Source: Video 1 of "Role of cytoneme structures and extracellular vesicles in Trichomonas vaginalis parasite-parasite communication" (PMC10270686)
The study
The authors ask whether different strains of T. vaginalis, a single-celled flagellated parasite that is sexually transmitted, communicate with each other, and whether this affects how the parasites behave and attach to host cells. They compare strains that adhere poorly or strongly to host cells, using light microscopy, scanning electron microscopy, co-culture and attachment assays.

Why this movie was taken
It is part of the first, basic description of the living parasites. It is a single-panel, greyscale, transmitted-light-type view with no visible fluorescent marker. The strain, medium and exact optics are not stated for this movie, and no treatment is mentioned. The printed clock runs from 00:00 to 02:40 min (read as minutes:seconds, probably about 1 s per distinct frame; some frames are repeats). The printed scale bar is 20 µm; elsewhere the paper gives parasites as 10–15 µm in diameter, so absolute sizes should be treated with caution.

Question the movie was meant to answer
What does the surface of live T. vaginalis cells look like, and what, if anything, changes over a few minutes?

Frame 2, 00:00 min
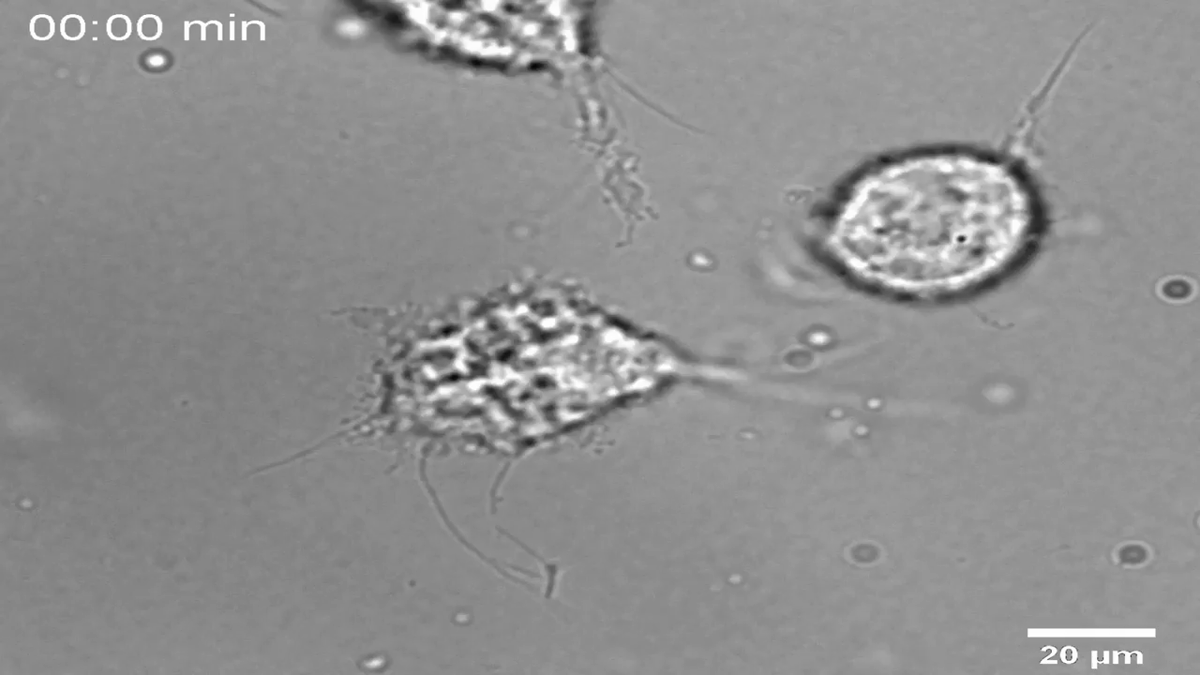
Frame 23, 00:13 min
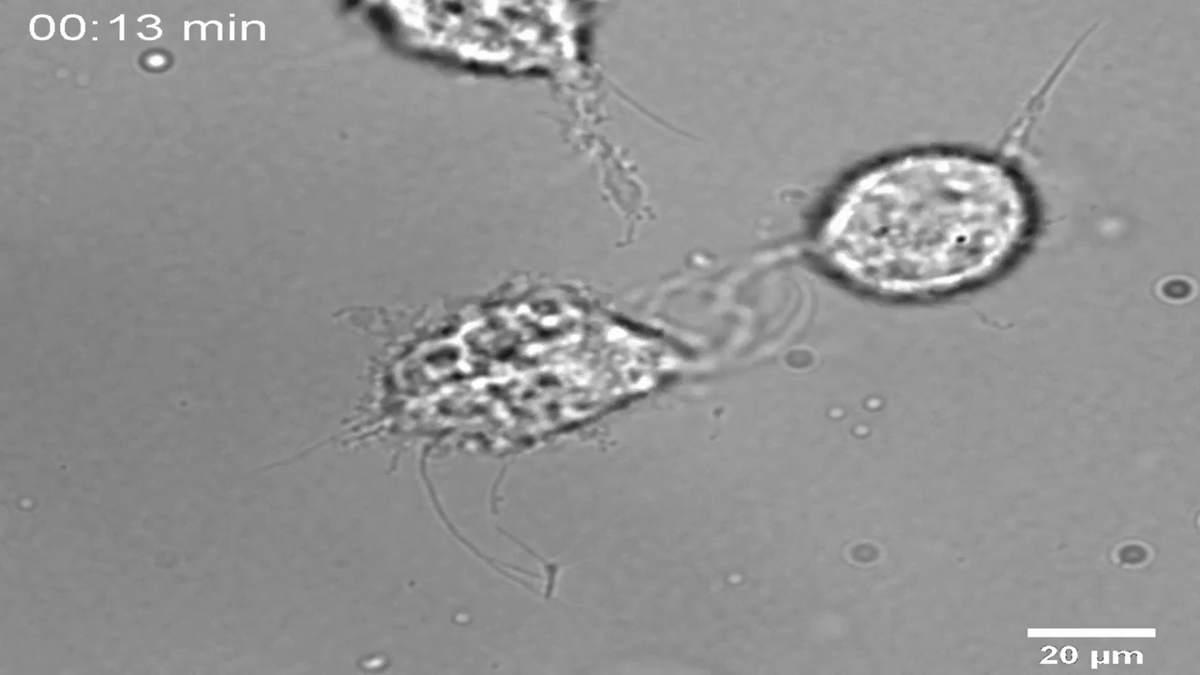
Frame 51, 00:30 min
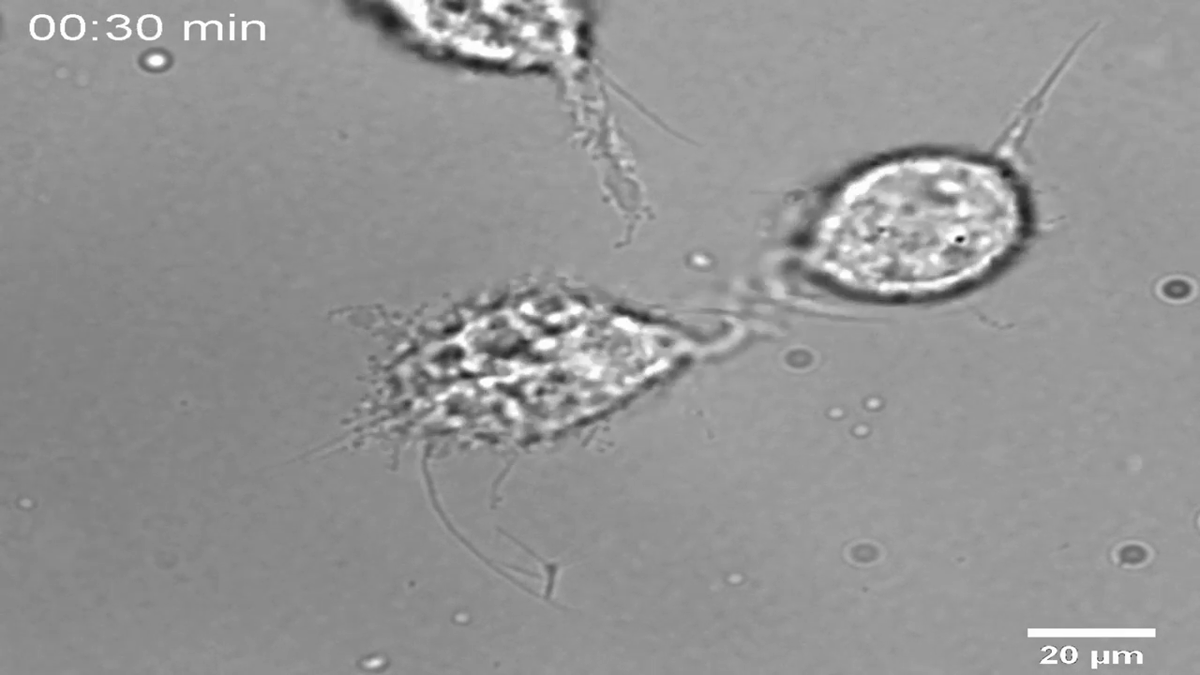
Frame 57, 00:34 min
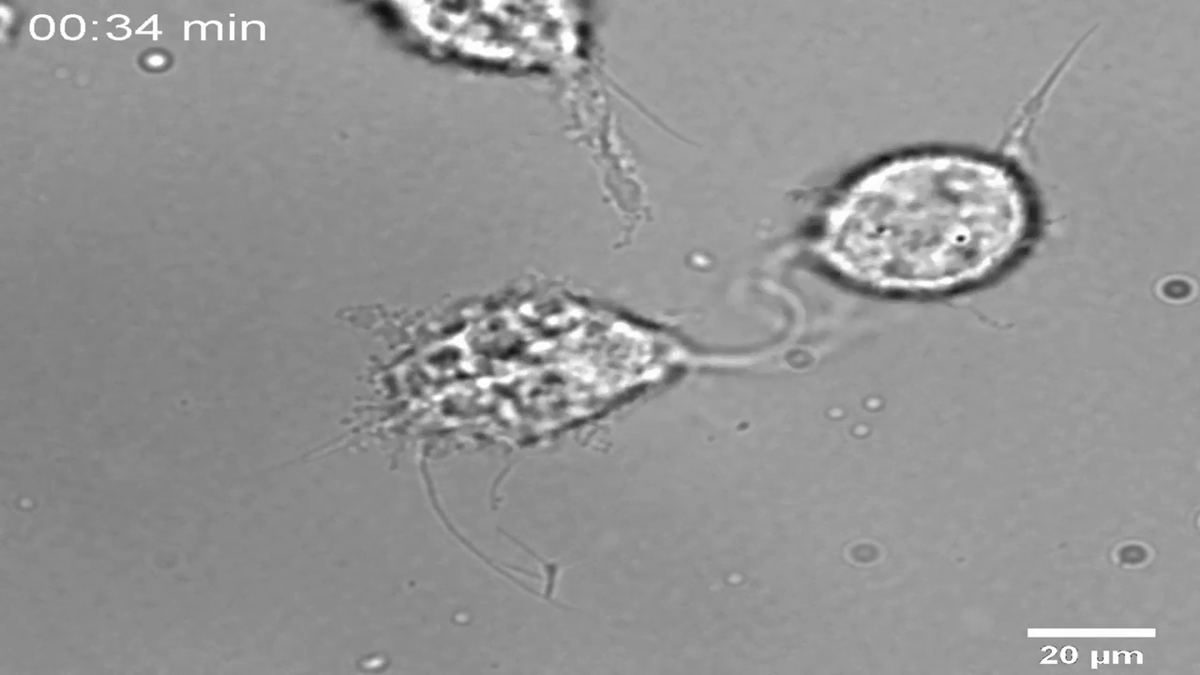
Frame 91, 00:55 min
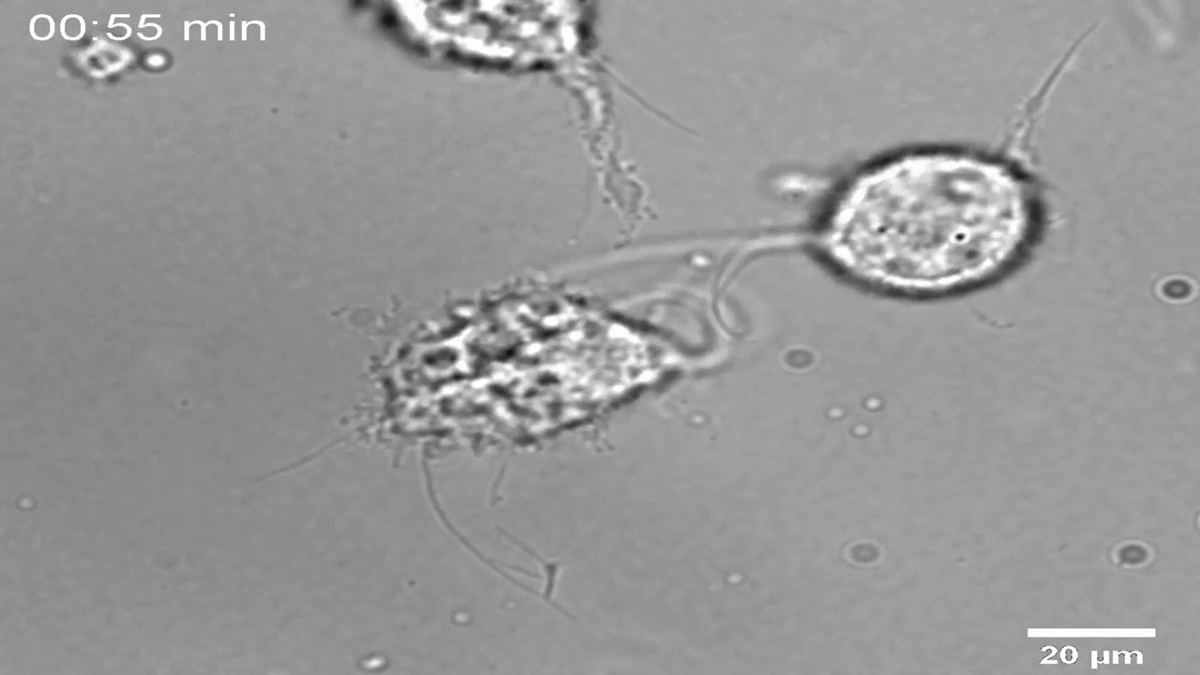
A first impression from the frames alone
Anchored parasites tug each other through temporarily entangled anterior flagella. Seen: when a tight strand, hook or chain joins the two anterior tips (about 30-33, 60, 78, 90, 138, 150 and 157 s), both bodies move toward each other. When the flagella come apart (34, 80, 91, 139, 151, 158 s), both recoil in opposite directions within about a second, and the neighbour's drawn-out anterior tip becomes blunter. Loose overlap (77, 101, 159 s) does not draw them together. The earlier notes measured strongly correlated movement of the two cells. Inference: force passes from cell to cell through the flagella and is resisted by attachment to the substrate. The background describes no mechanical pulling through flagella. Snagging, weak flagellar adhesion and coincident thrust are not separated at one frame per second.

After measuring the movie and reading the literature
Two anchored parasites tug each other by flagella
In one pair of surface-attached Trichomonas cells facing each other, both cells lurch together by up to about 3% of a body length, mostly when their beating front flagella form one visible strand, and move apart again when the strand is gone.

What could not be tested comes first. At one frame per second the flagellar beat is undersampled, so contact cannot be shown to precede advance. A flat image cannot prove that flagella touch. There is one pair, no isolated control cell in the same preparation, and no force measurement. An automatic measure of bridging between the cells did not predict their movement.

Within those limits the observation stands. Two Trichomonas cells lie anchored with their front ends facing, flagella beating into the shared gap. After removing repeated frames and correcting a whole-field jump that had inflated one recoil, the two bodies move as mirror images: steps correlate at -0.88 with no lag, with 63 joint opposed steps, none in the same direction and 44 one-sided. A third attached cell follows neither. Movements are at most about 3% of a cell length; the printed scale bar makes the cells implausibly large.

To link motion to the flagella I shuffled the gap images, scaled them to constant tip distance and scored them, only partly blind. Closure above 4 pixels occurred in 21 of 32 frames with a tight strand, 5 of 77 intermediate and 1 of 52 apart, well beyond shifted labels. Both cells advanced in 19 of 21 entries into a strand and retreated in 19 of 21 exits. The match is incomplete: 5 of 17 large closures show no scored strand and 8 of 21 strands give no large closure. Close views show hooks and knots. The left cell's front moves along the line to its partner, although the whole bodies do not.

A temporary mechanical link through the flagella is the best reading, at about two in three. Correlation persists in frames that look unlinked, leaving room for fluid coupling or an unresolved cytoneme. A single attached parasite in Video 2 also jerks, so reciprocity, not jerking, is the evidence. Snagging cannot be told from adhesion.

The paper cites this movie only for surface filaments; Figures 1 and 2 and their supplements show static protrusions and no tugging. The nearest opened work shows trichomonads connected through flagellar swellings; another infers approach after flagellar touch; both use fixed cells. What is left as new is live reciprocal movement and recoil in one pair. My search covered titles, abstracts and passages of a few papers. No role in clumping was tested.

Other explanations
1. Hydrodynamic coupling or synchrony of two facing flagellar pullers without touch (about 18%). For: correlation 0.72 persists in apart frames, and small steps correlate at -0.79. Against: intermediate overlap, with flagella close, gives a median of -0.1 px while tight strands give +5.4. Not excluded at 1 Hz.
2. A cytoneme tether (70-100 nm, not resolvable here) joins the flagellar bases and carries force alone or with the flagella (about 10%). For: source SEM shows flagellar cytonemes and cytonemes linking cells; would explain residual coupling. Against: a permanent tether does not predict the dependence on a visible thick strand.
3. Coincident independent thrust (about 5%). For: a lone attached parasite in Video 2 also jerks (step SD 1.75 px in x, host about 0.25), and 44 steps here are one-sided. Against: r=-0.88 at zero lag and 0 same-direction joint steps.
4. Imaging artefact (about 2%). Repeats removed, substrate jump corrected, substrate and dust do not show the motion.

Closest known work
Nearest: PMC8630684 (opened): SEM and immunofluorescence of T. vaginalis and T. foetus connected through flagella by extra-axonemal swellings. Same: flagellum-to-flagellum links between trichomonads. Left as new: reciprocal body movement and recoil timed to a visible strand in a live pair; the passages read report fixed cells.
PMC10747464 (opened): SEM; flagella touch a neighbour and "seemed to participate in cell recognition and the subsequent approach of the two cells". Same idea of approach after flagellar contact; inferred from fixed cells, no pulling measured.
PMC10270686 (source, opened): cytonemes connecting cells; no mechanics.
PMC4870996 (opened): T. brucei flagellar fusion, pairs joined for minutes to hours, then separating; fusion and protein exchange, no tugging in the passages read.
PMC3679542 (not opened, abstract): Chlamydomonas flagellar adhesion and dynein-1b pull a cell over a surface; related principle, not cell-to-cell.
PMC4114168 (not opened, opening lines): flagella synchronise through fluid alone; supports the hydrodynamic rival.

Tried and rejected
First tracking boxes were misplaced and redone. The 79-80 jump looked like a large recoil of the right cell; most of it is a field shift, which was subtracted. Automatic minimum-cost bright path: cost rho=-0.11, path minimum rho=-0.38 (wrong sign), so it does not support the strand link; it rates overlapping flagella as bridged (0 of its best-bridged quartile were apart frames), which is why I turned to shuffled scoring, but that choice came after seeing the failure. An ordered by-eye scoring gave tight +7.1, apart -1.7 px; not blind, not relied on. Drift was rejected by substrate and dust controls; coincident thrust is disfavoured, not excluded. One script stopped partway and was completed in a check. The first reader's statement that loose overlap does not draw cells together holds on the median only: 5 of 77 intermediate frames exceed 4 px.

